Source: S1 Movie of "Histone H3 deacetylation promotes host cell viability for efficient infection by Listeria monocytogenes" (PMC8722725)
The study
The authors infect cultured cells and mice with the intracellular bacterium Listeria monocytogenes and test what the host deacetylase SIRT2, which acts on histone H3 during infection, does for the host cell and for the bacteria.

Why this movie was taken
It follows infection over time in cells with and without SIRT2. Immortalised mouse embryonic fibroblasts (MEFs) from wildtype mice (top row) or Sirt2-/- mice (bottom row) were infected with L. monocytogenes expressing GFP. The methods give 50 bacteria per cell for 1 hour, then washing and medium with antibiotic (apparently gentamicin). Left column: transmitted light (grey), showing the cells. Middle: GFP (green), reporting the bacteria. Right: the two merged. Images were taken once per hour from 6 to 24 hours post infection on a Cytation 5 plate imager; the hour is printed in each row (19 frames). Scale bar 100 µm.

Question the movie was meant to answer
How do the host cells and the bacterial GFP signal change over time after infection, and do wildtype and Sirt2-/- cells differ?

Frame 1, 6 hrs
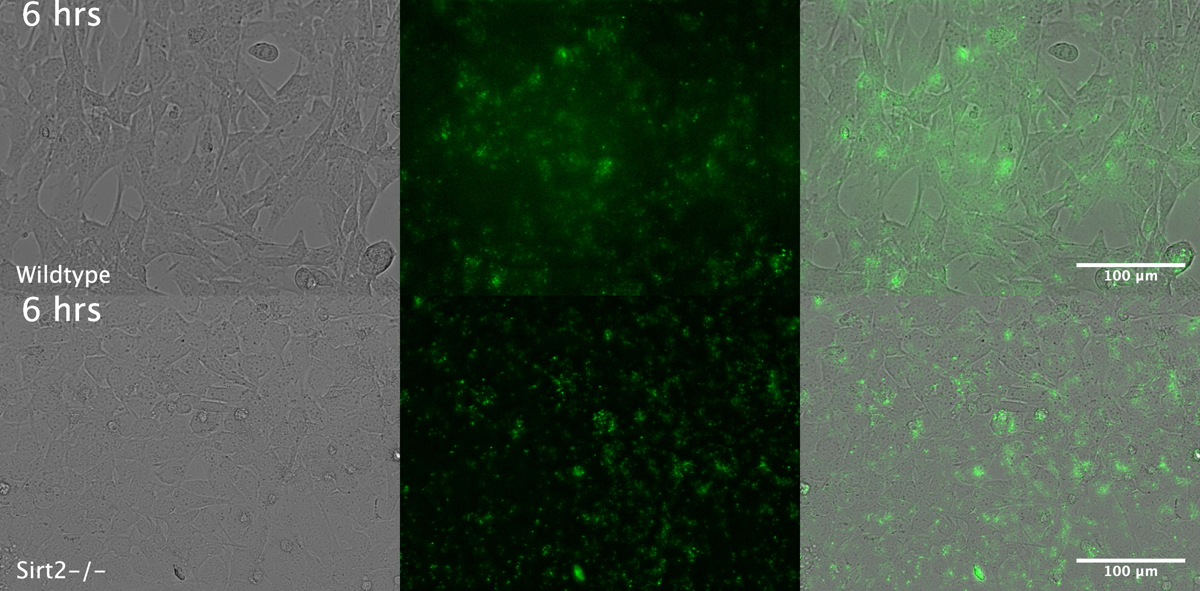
Fibroblasts here serve as the niche for *Listeria monocytogenes*, which in other work enters cells partly through InlB binding the Met receptor, breaks out of its vacuole with listeriolysin O, replicates in the cytosol and uses ActA-driven actin tails to push into neighbouring cells. Gentamicin enters host cells poorly, so it should kill bacteria left outside and confine growth to the intracellular population. SIRT2 normally deacetylates tubulin and other cytoplasmic proteins. During infection it is known to move to the nucleus and remove acetyl groups from histone H3 lysine 18, repressing host genes. Comparing the two genotypes asks whether losing it changes bacterial growth, host survival or both.

At 6 hours both populations are already infected but largely intact. Wildtype cells are spread and spindle-shaped with a few rounded ones among them, while Sirt2-/- cells form a flatter, more continuous layer. Bacterial GFP appears as scattered puncta and cell-sized clusters in both, consistent with many cells carrying bacteria, some of them probably with replicating groups. The haze over the wildtype cells is probably out-of-focus light, so brightness alone cannot rank the genotypes yet. Nor can GFP at this resolution separate vacuolar, cytosolic and surface-bound bacteria.

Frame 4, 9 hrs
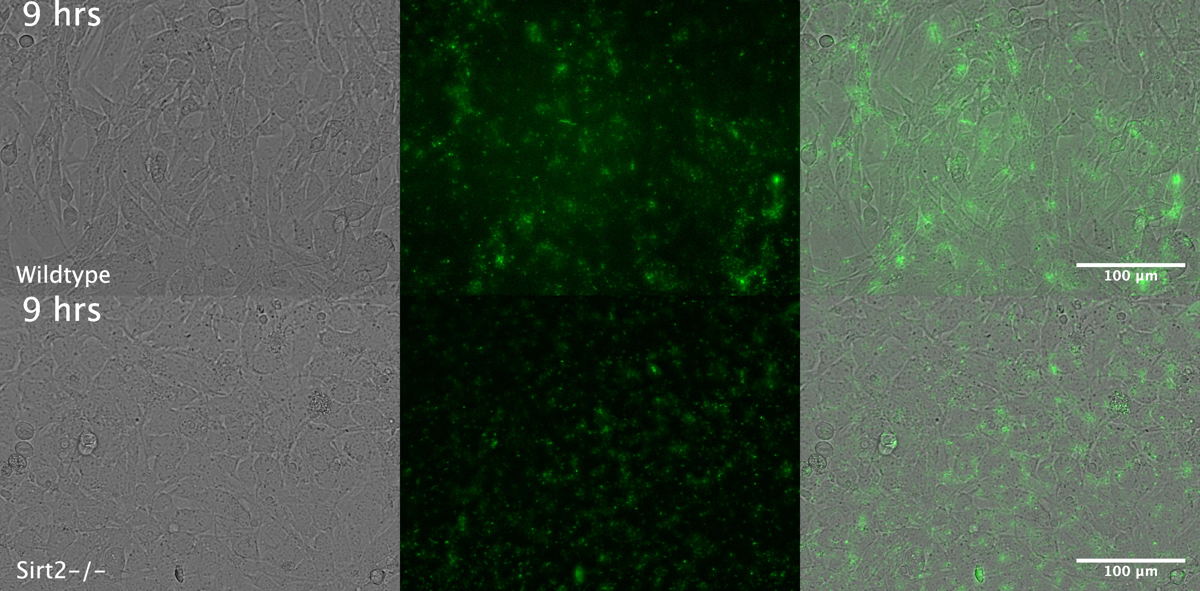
The two infections begin to diverge locally, while most host cells still tolerate their bacteria. In wildtype cells the bacteria probably replicate and spread in a few places: by 8 to 9 hours GFP puncta crowd into dense groups, some spanning what look like neighbouring cells. The signal averaged over the field does not rise yet, and sharper focus from 8 hours reveals more puncta, so growth is confined to these groups. Individual divisions or transfers cannot be followed at hourly intervals. The wildtype fibroblasts still spread and migrate, closing most of the gaps between them. At 7 hours two equal round cells lie pressed together and are gone an hour later, probably daughters of a division that re-spread, so infection has not stopped the host cytoskeleton or, it seems, the cell cycle.

In Sirt2-/- cells the bacterial population does not expand visibly. The bright clusters seen at 6 hours become fewer and dimmer, while the average signal dips by under a tenth. Dispersal from clusters or death of surface-bound bacteria could explain this, and softer focus contributes. The layer remains continuous, with a few rounded, granular cells that may be dying, so widespread host death does not explain the weaker signal.

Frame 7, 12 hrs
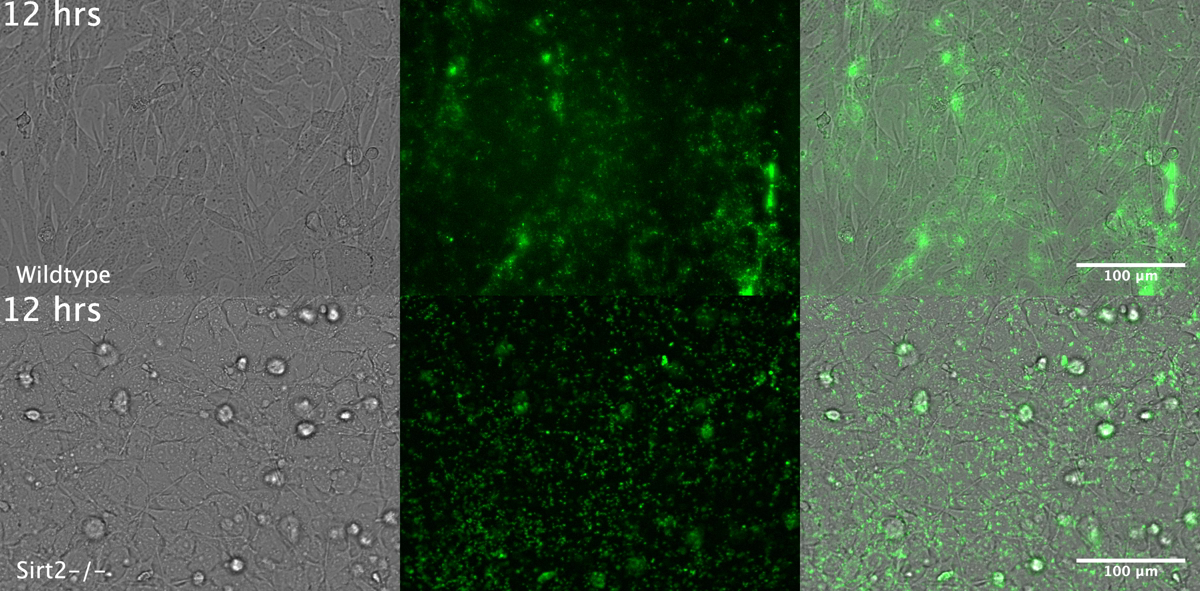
In wildtype cells, *Listeria* builds up in a few local infection foci while most of the host layer holds. From 9 to 12 hours the GFP clusters brighten and lengthen into streaks along the spindle-shaped fibroblasts, with dense puncta around them. This fits cytosolic replication plus spread into adjacent cells, though migration of heavily loaded cells could also move the signal. The wildtype layer stays spread, with few rounded cells; a touching pair of equal round cells at 10 hours is gone at 11, probably another division.

Sirt2-/- cells round up here and there at 10 and 11 hours; by 12 hours many are round and refractile, probably detaching or dying, over a layer that still persists. Sharp GFP puncta also appear across the whole field within that last hour, as the layer's fine granules switch from dark to bright, which marks a focal shift. The average signal rises by about 60 percent. With a doubling time near 80 minutes, as measured in an epithelial line (PMC11838505), replication could supply much of such a rise, but not the sudden sharpening everywhere, so the shift probably revealed bacteria already present and exaggerated the rounding. The dim Sirt2-/- signal at 9 hours therefore cannot be taken as restricted growth.

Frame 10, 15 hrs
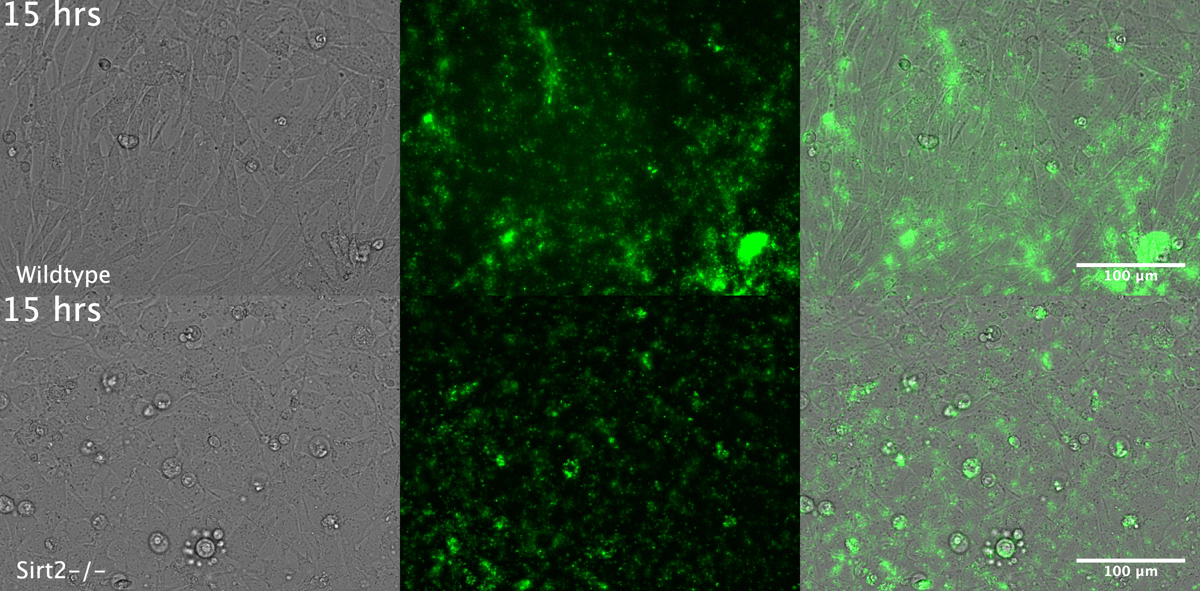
In wildtype cells, the most heavily loaded *Listeria* hosts begin to lose their shape. At 13 hours a refractile round cell packed with GFP lies away from the main focus and is gone an hour later, so it was probably a detached, floating host. The brightest attached fibroblast, stretched out at 12 hours, draws into a bulb with a trailing process at 13 to 14 hours. By 15 hours the bulb is gone and a dense bacterial mass sits at the foot of that process, where round granular cells had already gathered at 14 hours. Retraction of an overloaded cell toward its anchored end is likely, though hourly frames cannot prove it is the same cell, and nothing shows that it has died. Puncta widen around it while neighbouring cells stay spread, consistent with cell-to-cell spread.

Sirt2-/- cells still form a continuous layer, with many round cells on top, more than at 11 hours. One is ringed by bulges at 15 hours, suggesting apoptotic blebbing, in which actomyosin contraction forces out membrane. GFP rims another, so some rounded cells carry bacteria.

The sharp Sirt2-/- puncta blur again by 13 hours, but the average signal stays above its 11-hour level, and in one patch of the layer it has doubled by 15 hours. Some bacterial growth is therefore likely, well below that of the wildtype foci.

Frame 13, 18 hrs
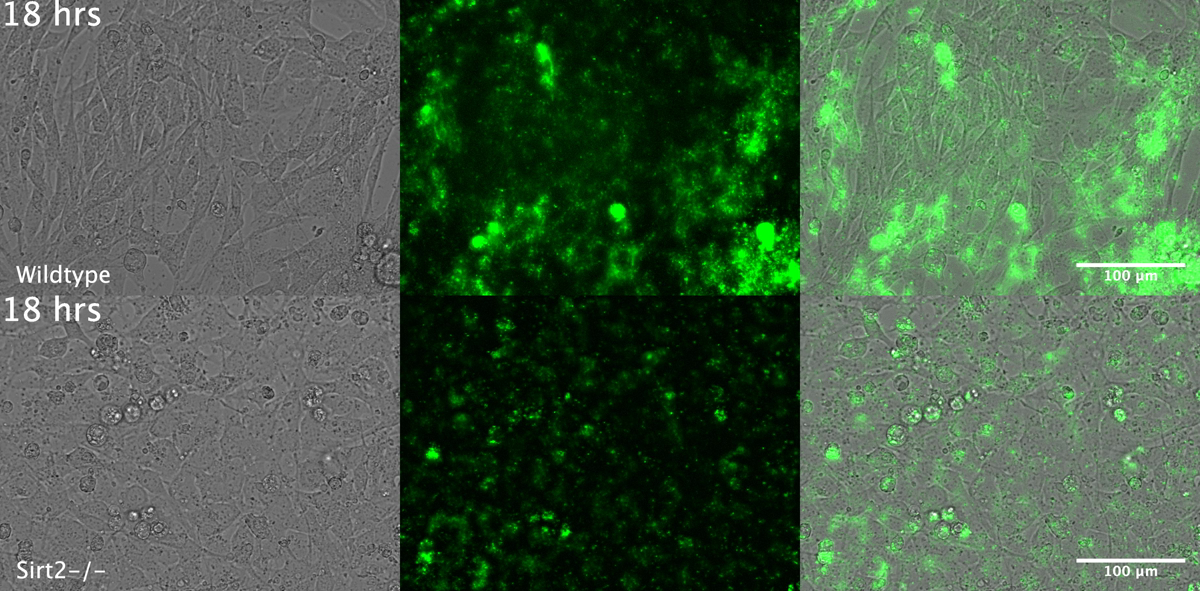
In wildtype cells, *Listeria* spreads out from its main focus and fills more hosts elsewhere. The brightest bacterial mass stays compact from 15 to 17 hours. By 18 hours it has become a smaller ball, about half the area, amid a wide field of puncta, while total GFP in that part of the layer still rises, so bacteria are redistributed and probably still multiplying. A cluster of rounded bodies and one large balloon-like cell appear there, suggesting a host failing osmotically, although lysis itself is not seen. Puncta around the ball could be bacteria in neighbours or released ones, which gentamicin should kill although their GFP may persist. Other foci brighten, and several rounded, GFP-packed bodies appear. Gaps open as nearby fibroblasts narrow or retract, while the middle of the layer stays spread with little signal.

Sirt2-/- cells show a conspicuous set of refractile round cells at 16 hours, and many of these carry the brightest GFP in the field. Most have shifted or gone by 17 hours, as loosely attached cells would. The layer beneath persists but becomes more granular. Apart from this 16-hour peak, the average signal holds near its 15-hour level, with one patch about twice as bright as the rest but no wildtype-like focus.

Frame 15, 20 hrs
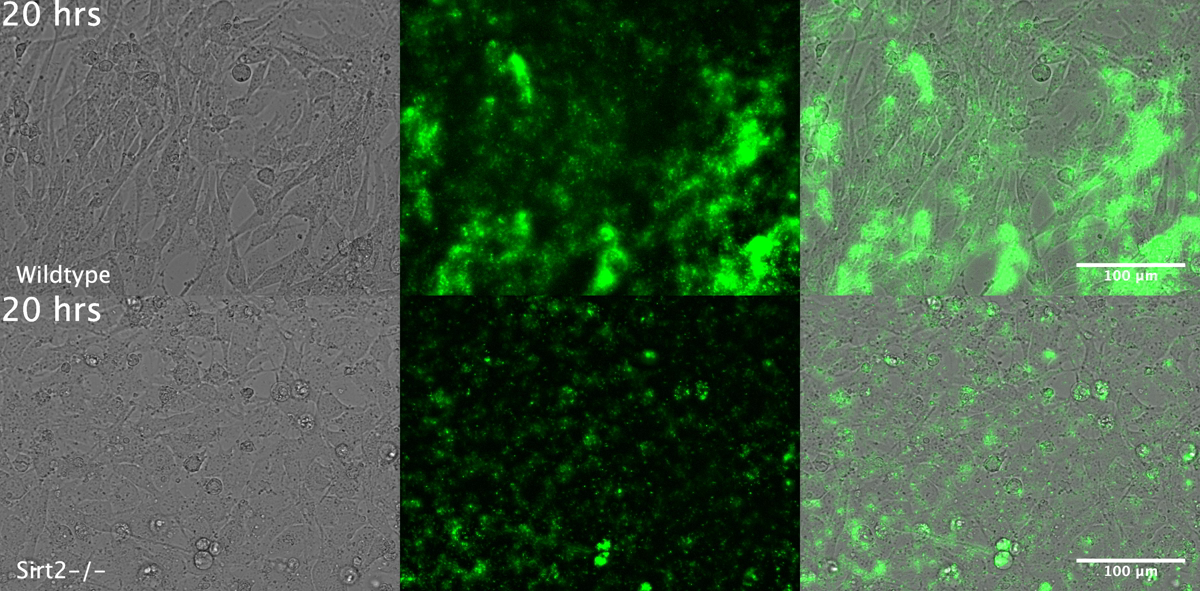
In wildtype cells, *Listeria* keeps growing and spreading through attached fibroblasts. One rounded, GFP-packed body seen at 18 hours dims at 19, when its refractile outline disappears, yet a compact GFP spot persists about 10 µm away and brightens again at 20 hours. A rounded cell may have detached from a loaded neighbour, or one cell may have settled and moved; lysis is not shown. Beside it, GFP around a dark centre, likely cytoplasmic bacteria surrounding a nucleus, brightens into an elongated mass by 20 hours. Two hours allow a doubling or more, so replication could explain this, with bacterial entry from neighbours or cell contraction contributing. The main focus keeps a dense bacterial mass although the balloon-like cell beside it is gone. Nearby foci widen and begin to join, as expected for cell-to-cell spread, and gaps in the layer enlarge, though many fibroblasts stay spread.

Sirt2-/- cells keep their granular layer. Rounded cells change places hourly, suggesting loosely attached or floating cells, so their counts poorly measure new death. A bright pair at 20 hours carries bacteria, but GFP elsewhere stays scattered, with little net change since 18 hours.

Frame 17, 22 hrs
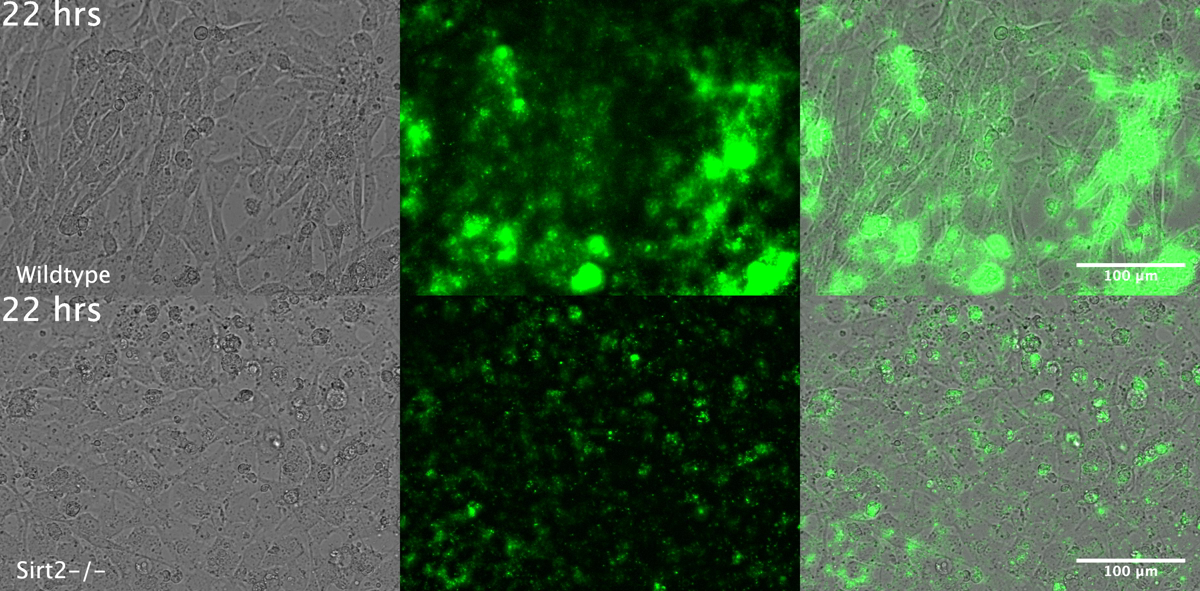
In wildtype cells, *Listeria* now probably fills some fibroblasts until they can no longer hold their shape. The elongated host with the dark centre becomes solidly GFP-filled at 21 hours, angular with a trailing process, then draws into a compact ball by 22 hours. Loss of adhesion while actomyosin still contracts would explain this, concentrating bacteria already present, so the brighter ball need not mean equal growth. Its membrane may still be intact, because the signal has not scattered. Nearby, separate foci join into a nearly continuous band, as expected from replication plus cell-to-cell spread, although softer focus at 22 hours exaggerates the merging. Many neighbours remain spindle-shaped.

In Sirt2-/- cells, many refractile round cells appear at 21 hours and look flatter and more granular at 22, so focus or floating cells again confuse the count. The bright pair is gone, probably drifted or detached. GFP now often marks round, cell-sized clusters, so bacteria persist in or on these cells without building large foci.

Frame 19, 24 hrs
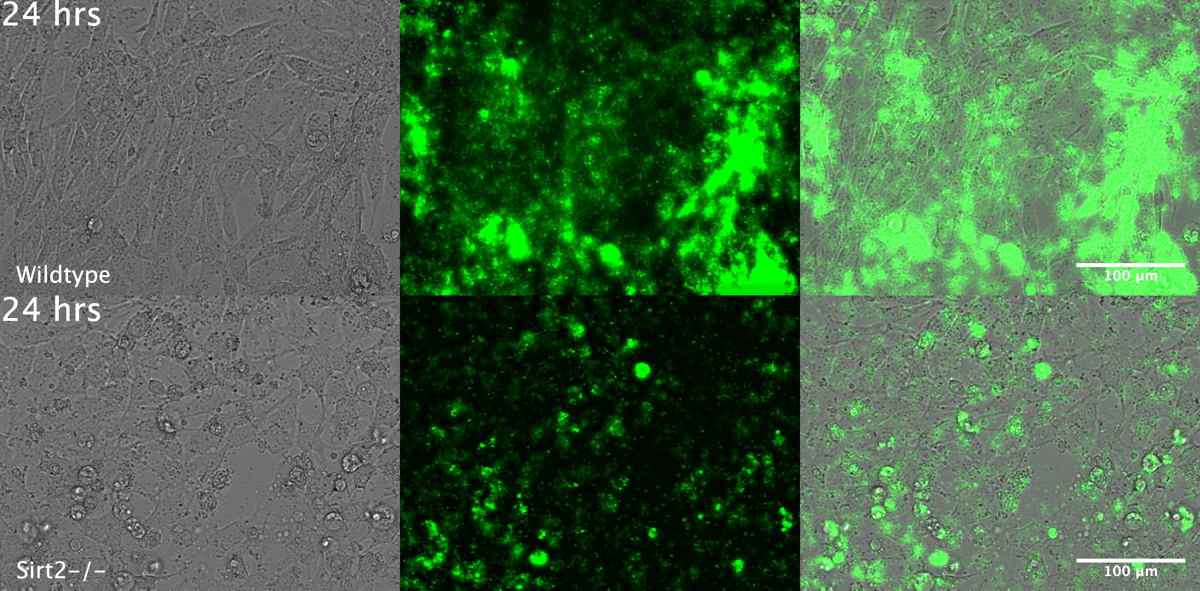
In wildtype cells, *Listeria* still spreads through an attached fibroblast layer while at least one spent host loosens. The compact, GFP-packed cell becomes rounder and shifts by roughly 45 µm at 23 hours, then is gone by 24. Such a jump suggests it had already lost its grip, and no comparable burst of bacteria replaces it, so it either floated away or slid out of the field, whose edge it had reached. A smaller loaded body beside it stays. The foci widen into dense puncta and streaks along spindle-shaped neighbours, probably through replication plus actin-based spread, though sharper focus at 24 hours reveals more puncta.

In Sirt2-/- cells, bright, cell-sized GFP bodies appear for one frame, one at 23 hours and others at 24, in places that were dim an hour earlier. An hour is too short to fill a cell by replication, so loaded round cells probably drifted in. Other rounded cells carry GFP, and the average signal reaches its highest value yet. Several bare-looking gaps open in the layer, the largest some 55 by 75 µm, suggesting host retraction or loss.

Above one brightness threshold, GFP covers about 40 percent of the wildtype field and 5 percent of the Sirt2-/- field. This is consistent with SIRT2 favouring bacterial expansion. Host loss could also limit the Sirt2-/- niche, and one field cannot separate these effects.

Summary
*Listeria* grows inside cultured fibroblasts, where gentamicin reaches it poorly. In other work it replicates in the cytosol and uses actin tails to enter neighbouring cells. At 6 hours both genotypes carry scattered GFP-positive bacteria in largely intact layers, and wildtype fibroblasts still close gaps and probably divide. In wildtype cells, bacteria gather into local foci by 12 hours. These brighten by 18 hours, widen and join around 20 to 22 hours, and cover about 40 percent of the field by 24 hours, probably through replication plus cell-to-cell spread. Many wildtype fibroblasts stay spindle-shaped, while some overloaded hosts contract: one draws into a compact ball at 22 hours, shifts, and is gone by 24, either detached or out of the field. In Sirt2-/- cells, average GFP stays flat until 11 hours and then roughly doubles by 24, without foci of wildtype size. Round cells recur from 10 hours, with a peak at 16 hours in which many carry bright GFP, and by 24 hours the layer is granular with bare-looking gaps. Focus changes exaggerated the rounding and the puncta at 12 hours.

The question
The movie answers this partly. The bacterial difference is clear in these fields: average GFP above background rises about fourfold in wildtype, an underestimate because the display saturates and haze lifts the start, and about twofold in Sirt2-/-. So growth is weaker without SIRT2 but not absent. This agrees with earlier work in which SIRT2 favours acute *Listeria* infection (PMC4489762). The host difference is weaker. Sirt2-/- cells show more rounded and granular cells, especially from 12 hours, but many could be floating and no death marker identifies them. There are no uninfected controls, replicate fields or cell counts here. Haze, focus shifts and saturated signal prevent fair quantification, and the movie cannot separate reduced replication, reduced spread and loss of host cells, or show whether histone H3 is involved.

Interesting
Wildtype bacteria expand in a few foci while much of the layer stays dim, despite 50 bacteria per cell. A minority of permissive hosts may seed infection (moderate confidence). Spread into fresh cells may also sustain growth, because in epithelial cells replication slows first at the crowded centre of a focus (PMC11838505). Tracking bacterial lineages, and comparing wildtype with ActA-deficient bacteria, would separate these.

Sirt2-/- bacteria increase slowly in total. They could be trapped in vacuoles, where *Listeria* can persist with slow or no division (PMC5708623), dividing but lost with their hosts, or partly dead with lasting GFP (low confidence on which). Galectin-3, LAMP1 and actin staining would locate them; colony counts and a GFP-dilution reporter would measure survival and division.

Load and rounding relate differently in the two genotypes. Heavily loaded wildtype regions often stay attached, whereas in Sirt2-/- cells the rounded, granular cells carry much of the brightest GFP, about two to three times the rest of the layer at 16 and 24 hours. Losing SIRT2 may lower tolerance of infection, so that hosts round up at a lower load and take their bacteria with them, or alter adhesion through tubulin acetylation (low to moderate confidence, since floating cells confuse counts). Live caspase and membrane-integrity dyes, uninfected controls, and rescue with active or catalytically dead SIRT2 would test this.

